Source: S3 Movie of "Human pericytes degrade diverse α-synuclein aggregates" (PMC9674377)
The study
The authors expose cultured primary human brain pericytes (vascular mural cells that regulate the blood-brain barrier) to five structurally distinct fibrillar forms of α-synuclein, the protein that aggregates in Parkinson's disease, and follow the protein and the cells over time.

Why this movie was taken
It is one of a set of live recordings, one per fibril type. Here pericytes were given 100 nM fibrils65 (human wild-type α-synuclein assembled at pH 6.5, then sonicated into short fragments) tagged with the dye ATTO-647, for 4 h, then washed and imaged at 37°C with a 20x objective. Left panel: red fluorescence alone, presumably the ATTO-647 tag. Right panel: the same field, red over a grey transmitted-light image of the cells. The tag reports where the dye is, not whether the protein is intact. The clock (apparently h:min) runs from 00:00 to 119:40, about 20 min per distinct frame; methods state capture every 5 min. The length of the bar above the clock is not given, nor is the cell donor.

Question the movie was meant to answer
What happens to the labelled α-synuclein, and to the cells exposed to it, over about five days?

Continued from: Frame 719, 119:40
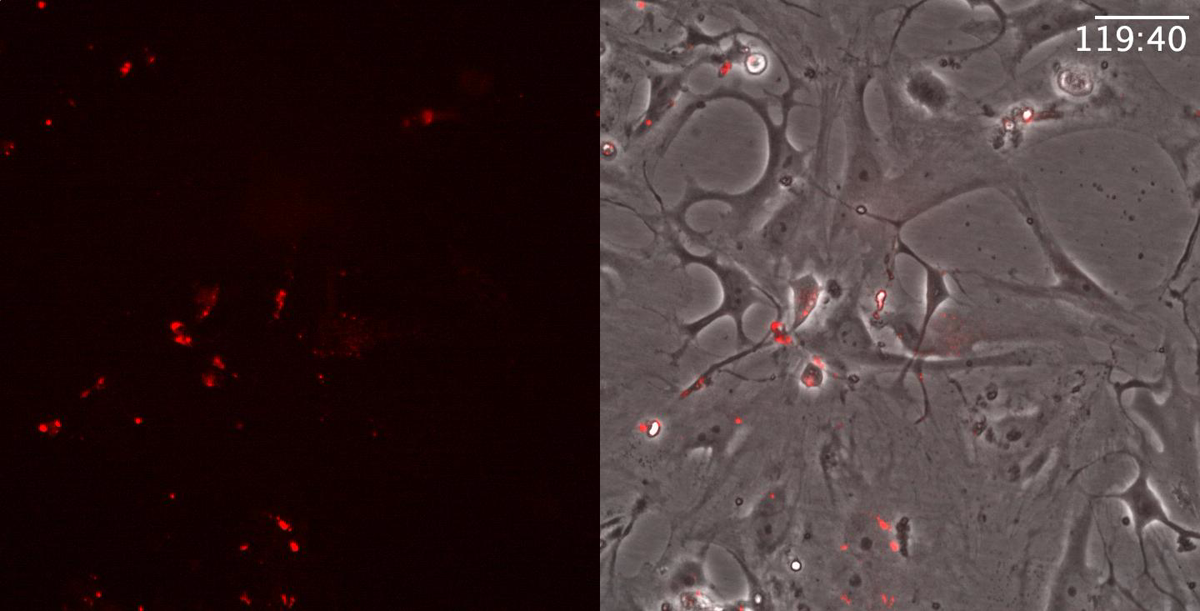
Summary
Pericytes that took up fibrils during the 4 h exposure hold the ATTO-647 tag in perinuclear puncta, probably late endosomes and lysosomes, and loading is very uneven at 00:00. Cargo moves with its host: puncta crowd when a cell contracts and disperse when it spreads, so local brightness misleads and total signal per cell is the better guide. The heaviest-loaded cell rounds at 28:20, then repeatedly flattens and contracts without dividing. Its total tag is roughly steady until about 39:00, then falls by about half by 58:40 and to about a tenth by 98:00, while the cell stays attached.

From about 36:40, and widely by 63:40, the monolayer pulls into cords around open gaps, probably as actomyosin tension overcomes adhesion. Little-labelled cells do this too. Thin sheets later re-cover many gaps, although large ones remain at 119:40.

Fine puncta fade while coarse clumps, present from the start, persist. At least one loaded cell probably dies (94:00–99:20), and perhaps another at 119:20, with tag staying in their remains. Little-labelled cells also round up or appear to die, for example by 28:20 and 54:20.

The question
The movie shows substantial but selective loss of tag. The field keeps about a third of its starting signal; the exit of one loaded cell near 37:00 removes roughly a fifth, and the rest is mostly fine, dispersed tag disappearing. Bright-clump signal is level from about 60:00. Bleaching is an unlikely main cause, because the clump at the field edge does not dim and a chain cell keeps its signal while the heaviest-loaded cell loses most of its own. Degradation fits: other human pericytes break down α-synuclein aggregates through lysosomes over days [PMC9569325]. Release, transfer and focus could contribute, and the tag cannot show whether the protein is intact.

Many exposed cells stay motile and re-spread, while the monolayer opens and a few loaded cells probably die. Without unexposed cells, neither gaps nor death can be attributed to fibrils.

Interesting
1. Fine tag fades but large clumps do not, and they do not become more numerous; the horseshoe at 41:20 was already an arched clump by 33:40. Pericytes may clear small cargo and fail on large aggregates, or the clumps may lie outside degradative compartments. The contrast is fairly clear; the mechanism is uncertain. Test with LAMP1 and pH reporters, lysosome inhibition, electron microscopy, and α-synuclein immunoblots over time.

2. Loaded and little-labelled pericytes both retract and re-spread. This could reflect shared contractility, culture stress or secreted signals rather than each cell's own load. The behaviour is clear, its cause unknown. Compare unexposed and monomer-treated cultures, measure traction, inhibit ROCK or myosin II, and transfer conditioned medium.

3. Tag stays in dead-cell remains, and one large clump stays in place from about 43:00 to the end while cells stretch, overlap and move away around it. It might be pinned in an anchored process or stuck to the substrate, and could be a reservoir for neighbours or simply inert. Retention is clear; the clump's location is unsure, and uptake was not seen. Test with membrane and death dyes, surface-fluorescence quenching, and co-culture with differently labelled, unexposed pericytes.

